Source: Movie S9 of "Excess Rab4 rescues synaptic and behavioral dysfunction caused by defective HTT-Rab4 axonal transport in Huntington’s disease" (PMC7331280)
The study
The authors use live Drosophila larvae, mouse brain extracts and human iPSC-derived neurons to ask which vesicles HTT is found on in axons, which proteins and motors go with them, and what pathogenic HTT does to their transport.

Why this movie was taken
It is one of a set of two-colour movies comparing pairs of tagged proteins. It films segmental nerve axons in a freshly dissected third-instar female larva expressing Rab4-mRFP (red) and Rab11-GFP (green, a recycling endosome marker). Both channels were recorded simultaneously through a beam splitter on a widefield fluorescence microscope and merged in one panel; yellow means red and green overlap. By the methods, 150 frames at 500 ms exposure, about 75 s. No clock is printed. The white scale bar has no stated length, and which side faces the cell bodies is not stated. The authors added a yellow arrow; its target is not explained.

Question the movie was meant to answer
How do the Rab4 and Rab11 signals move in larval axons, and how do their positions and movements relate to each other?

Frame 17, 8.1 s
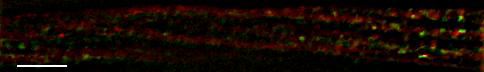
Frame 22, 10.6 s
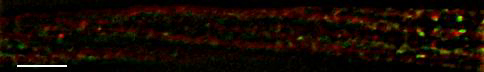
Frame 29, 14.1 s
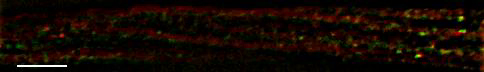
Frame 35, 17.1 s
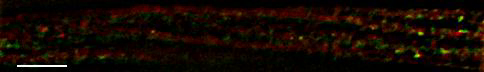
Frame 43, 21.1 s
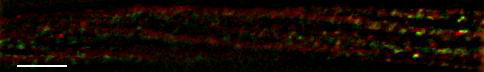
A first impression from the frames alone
Two carriers stay in contact for about 18 s and part in swapped order with their Rab balances kept. Seen: a Rab11-richer leader and a Rab4-richer follower, distinct before 6 s, close into one body that barely advances. From about 24.7 s the Rab4-richer part leaves ahead while the Rab11-richer part stays. Established: fused endosomes would be expected to mix or re-sort their membrane and Rabs. Inference: the follower was probably held up behind a stalled leader and then slipped past, either in one axon or in closely stacked axons. A Rab identity that survives prolonged contact is more telling than overlap in a still frame. The body looked more mixed at about 10.6, 17.1 and 24.2 s, so a brief exchange is not excluded.

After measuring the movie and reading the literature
One axonal endosome overtakes another, label balances kept
In one event in a fly nerve, a Rab4-richer carrier catches up with a slowing Rab11-richer carrier, stays within a few pixels of it for about 18 seconds and then goes ahead along a slightly offset path, and each broadly keeps its own red-green balance; whether they truly touched, or even shared an axon, is not known.

What cannot be tested comes first: membrane contact, a shared axon and content mixing are beyond this widefield, display-scaled movie, and there is one pair.

Seen: two bright carriers on the lower strand move left in file order. Both carry both labels; the leader is the more Rab11-rich, the follower the more Rab4-rich. They close at 6 s, stay close for about 18 s, and the follower leaves ahead at about 24 s.

'One body' needs correction. For the first third the peaks are separable, 3.4-5.1 px apart; then they lie about 2 px apart, below resolution. The follower fits better behind the leader in 42 of 42 frames tested up to frame 47 and ahead in 3 of 3 afterwards. Keeping the earlier colour ratios fits better than one shared ratio in 37 of 38 contact frames. In simulations the same test chose correctly for 19 of 19 kept and 19 of 19 mixed pairs. Lasting mixing is therefore unlikely.

Against this, the gain in fit is modest, frame 49 prefers mixing, the leader's ratio dips just after parting before recovering, and the follower's trailing red tail is not in the models. A brief or small exchange is not excluded.

The reader's mechanism, a follower stuck behind a stalled leader, is weaker. The leader stays near the same place for about 18 s after the follower has gone, and each carrier later slows near x 384-388 without contact. A slow zone in the track is an untested inference; the dwell correlation is not significant. The follower's path lies above the leader's at all 11 matched positions, by about one pixel, roughly 0.1 um on an inferred scale. That fits neighbouring tracks in one axon or two stacked axons.

Drift, misregistration and splicing do not explain it. None of 4 other movies showed an overtaking by eye, and none has this label pair.

The source paper almost certainly plots this event in Fig. 2b, with the same convergence, parting and later resumption (a check against), as its example of co-migration, without mention of overtaking. Impeding and bypassing of cargo in axons is already reviewed. What is left as new is the order swap with broadly retained Rab4/Rab11 balance in one pair. It is mainly a caution: part of that yellow track is two carriers lying together.

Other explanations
1. Optical overlap in two neighbouring axons (about 40%, a subset of the passing explanation). For: parallel lanes about 0.1 um apart, and nerves pack many axons. Against, weakly: both slow over the same stretches. Depth unknown; cannot be excluded.

2. F physically held up behind stalled L, the reader's inference (about 25%). For: F slows on arrival at f13. Against: L had already slowed, the pair still creeps, F pauses again without L near it, L stays put after F leaves. No causal test possible.

3. Brief fusion or kiss-and-run with re-sorting (about 10%). For: L's ratio dips after parting; f27-f48 is unresolved; f49 prefers equalised. Against: L's ratio later returns to 0.81-0.88; equalised is worse in 37 of 38 frames. 'Looks mixed' at 10.6 s is contradicted: at f22 green has two peaks, x 417-418 and 422; at 17.1 and 24.2 s spot overlap is enough. A transfer shorter or smaller than the fit can see remains possible.

4. Identity swap: L receives Rab4 and leaves while F stays (about 4%). Needs the colour gradient to reverse without motion within about f47-f48; F's upper lane continues through f46-f50. Colour models alone cannot exclude it.

5. Channel misregistration or stage drift (<2%): 0.3 px and <=0.6 px.

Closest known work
Nearest opened: PMC7331280 (source; Fig. 2b plots the same event as co-migration). What is left as new: order swap and broadly retained Rab4/Rab11 balance across a close pass, n=1.
PMC6823667 (opened, passages): review; stationary cargo impedes moving cargo in axons, and cargo can bypass it, for example by switching track. Same kind of behaviour; no Rab pair or label balance. It cites Che et al. 2016, 'Cargos slow down when crossing stationary organelles' (PMC4695265), by title the closest; I tried to open it but it is not in the open collection.
PMC10645962 (opened, passages): jams and tandem movement of label-free cargos in live cells; not axons, no Rab identity.
PMC9359993 (opened, passages): Rab11 and Rab5 vesicles kiss-and-run on sorting endosomes, with cargo flow; the alternative outcome, in HeLa and worm cells.
PMC13070254 (opened, passages): Rab4 axonal transport in fly larvae; no such encounter in what I read.
PMC7873188 (not opened; abstract): vesicles pause at microtubule ends.

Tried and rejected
Free two-spot fits during contact: spots swap identity or take over a neighbour, so fixed-shape, fixed-ratio fits were used, then checked against a free common ratio, both orders, and simulated mixed and kept pairs. The simulations use white noise and no red tail. Aperture ratios after parting are contaminated for F. The shared pause-site test did not reach significance. Searches for axonal encounters that pass without mixing found no direct match. The first drift script failed and was rerun.

